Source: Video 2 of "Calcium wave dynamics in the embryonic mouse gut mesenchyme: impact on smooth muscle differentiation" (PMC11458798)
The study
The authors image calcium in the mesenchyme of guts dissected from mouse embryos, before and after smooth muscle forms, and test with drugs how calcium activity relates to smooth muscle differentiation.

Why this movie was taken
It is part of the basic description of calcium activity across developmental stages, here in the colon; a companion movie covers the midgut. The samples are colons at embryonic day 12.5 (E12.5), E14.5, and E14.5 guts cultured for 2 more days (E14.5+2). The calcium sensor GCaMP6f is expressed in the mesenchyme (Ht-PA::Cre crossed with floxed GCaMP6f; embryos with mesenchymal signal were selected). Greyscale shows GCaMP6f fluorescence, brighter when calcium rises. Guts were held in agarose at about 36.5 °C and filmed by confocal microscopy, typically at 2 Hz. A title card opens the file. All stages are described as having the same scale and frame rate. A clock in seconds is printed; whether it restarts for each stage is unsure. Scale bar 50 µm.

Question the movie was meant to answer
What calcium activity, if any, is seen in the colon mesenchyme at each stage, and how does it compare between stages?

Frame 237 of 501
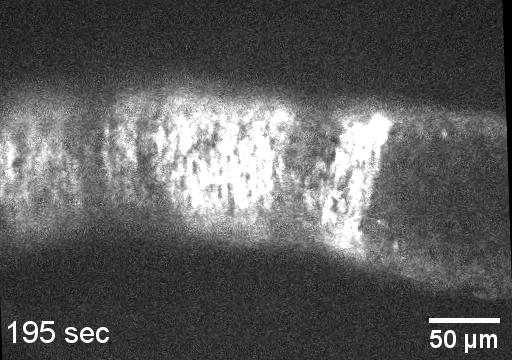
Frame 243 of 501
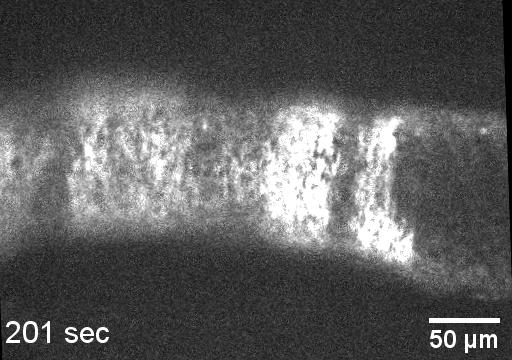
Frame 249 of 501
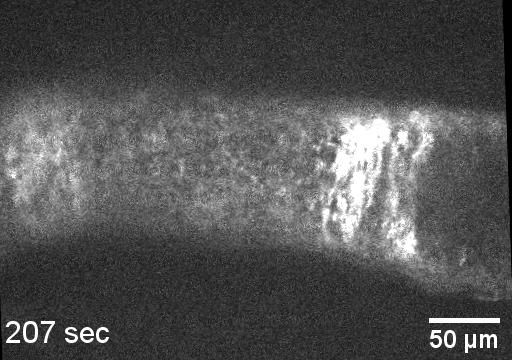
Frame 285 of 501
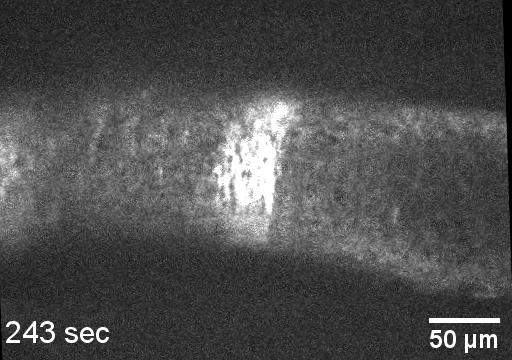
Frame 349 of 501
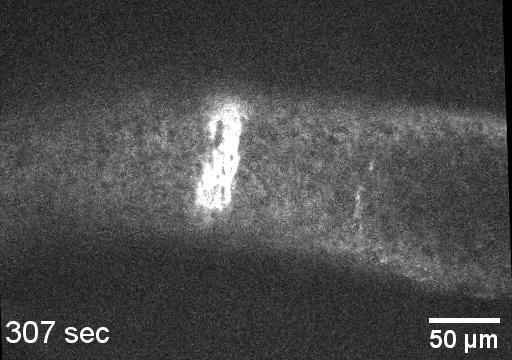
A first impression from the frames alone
Wall already narrows behind calcium rings at E14.5, with a long calcium-to-force delay. Seen: after a ring passes, the two sides of the wall draw together by about 4-6 µm (roughly 5-8%). The narrowest point comes about 8 s after the calcium peak, when local calcium is falling, and the wall then widens again. It repeats for several rings. Known: contraction needs calcium, calmodulin, myosin light-chain kinase and an organised contractile layer, and myogenic contractions are reported from E13.5 in mouse gut. Inference: the rings are not purely a pre-contractile signal at this stage in the colon. If calcium and force are already coupled, effects of calcium drugs on differentiation could act partly through lost tension.

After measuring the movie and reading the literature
Embryonic colon narrows seconds after each calcium ring
In one day-14.5 mouse embryo colon, travelling rings of calcium are followed roughly 5-8 seconds later by a small real squeeze of the gut (10 of 11 well-separated local passages, about 2-6 micrometres); the source paper already says colon contractions begin at this age but does not measure the delay.

First, what is missing. No myosin inhibitor or force reading exists for this E14.5 colon, and it is one gut. That the narrowing is muscle contraction is therefore inferred, and any role for tension in the drug effects is untested here.

What is seen is solid. I tracked cell texture inside the upper and lower wall, which ring glow cannot move. Of 11 well-separated ring passages at seven positions, 10 were followed by a narrowing above 1.5 µm, reaching 3-6 µm in mid-field; the eleventh was 1.5 µm. A motionless gut with the real glow imposed gave 0 of 11. Both walls move inward. Where the last ring never arrives, the wall changes by 0.3 µm or less; beside the place where the third ring stopped it still moved 1.4 µm, so some pull spreads. The second ring of a close pair added little, because the wall was still narrowed.

The lag is real but not a fixed number. The narrowest point came 3-16 s after the calcium peak, median 8, mostly 6-8 by a second window and 4-7 by half-heights. By then calcium had fallen well back.

The same test finds the squeeze in 12 of 14 passages in the E14.5+2 colon (median lag 4 s) and 5 of 5 in the E14.5 midgut (3 s). It finds none in 3 of 3 passages in the E12.5 midgut, though its waves are bright, and none in the waveless E12.5 colon. Bright calcium alone does not create the signal.

The simplest account is ordinary calcium-driven contraction in young circular muscle, which the paper shows stained in the hindgut at this age. A slow low-pass of local calcium describes the width well, slower in E14.5 colon than in midgut. Since colon calcium also lasts longer, the 'delay' is probably a mixture of long calcium, slow build-up and slow relaxation. The E14.5+2 colon fits are weaker, so a clean story of maturation is not shown.

The main message is already printed. The Discussion puts the first visible colon motility at E14.5 and says that calcium-channel blockers might act by removing contraction, which its stretch test does not settle. Figure 3 marks contraction only in jejunum and plots no width or lag; Figure 4 concerns E12.5 midgut and E12.5+2 guts. Other papers I opened report early myogenic contractions but no calcium-to-narrowing delay in the passages read. What is left is a modest measurement from one colon, which needs several guts, raw unsaturated stacks and a myosin inhibitor.

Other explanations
1) Edge-glow artefact: excluded, static-glow control 0 of 11, <=0.4 µm. About 0.02.
2) Drift or focus shift: not ring-locked or symmetric by itself; slow re-widening exists, and an out-of-plane shift caused by contraction could bias amplitude. It could not be tested in a single optical plane. About 0.03 as sole cause.
3) Passive pull or lumen fluid from a neighbouring active segment: contributes at ring ends (1.4 µm at x=368 where the third ring stopped; slight widening ahead of rings). About 0.05 as main cause.
4) Wrong clock (true 2 Hz, the Methods rate): would halve the lag in seconds; frequencies in the printed clock fit the plotted ones. About 0.05-0.1.
5) Saturated display shifting the calcium peak: can shift it by a frame or two (estimate); half-height timing still mostly 4-7. Slow GCaMP kinetics would shorten, not lengthen, the apparent lag (established knowledge).

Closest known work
Nearest: PMC11458798 (source; opened): same tissue and movie; states E14.5 colon motility onset and wave-linked contraction in midgut. Left as new: only the measured narrowing size and lag in this one colon.
PMC8206791 (opened, passages): E14.5 mouse duodenum contractions, 28 % transverse strain; larger, other region, no muscle calcium timing in passages read.
PMC5319669 (opened, passages): chick motility onset, calcium dependent; cites Roberts et al. for first mouse contractions at E13.5, mouse hindgut motility around E14.5 and E16.5 colon ripples of 20 % at 40 µm/s; no calcium lag in passages read.
PMC11363105 (opened, passages): restates myogenic mouse motility from E13.5; calcium work on enteric neurons.
PMC12373395 (opened, passages): chick hindgut organoid, calcium concomitant with contraction; 0.7 s is an ICC-to-muscle calcium lag, not calcium to narrowing.
Roberts et al. 2010 was not opened.

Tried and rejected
Edge-threshold diameter avoided because ring glow shifts it. Video 6 (ML-7) tried as a myosin test: E12.5 midgut has no clear squeeze to lose, drift dominates, its automatic scale was unreliable and its leaky fits sit near the search limit, so it says nothing about E14.5 colon. E14.5+2 midgut: a third to over half of frames untrackable. Minima at x=368-436 during the double ring rejected as tracking jumps. The 10 % onset timing of a check is blurred by ring approach across the tile. Correlation alone rejected as proof: the static test itself gives r about -0.5 or more at trivial amplitude. Ring-by-ring amplitudes for the close pair are not separable and are left out of the headline count.

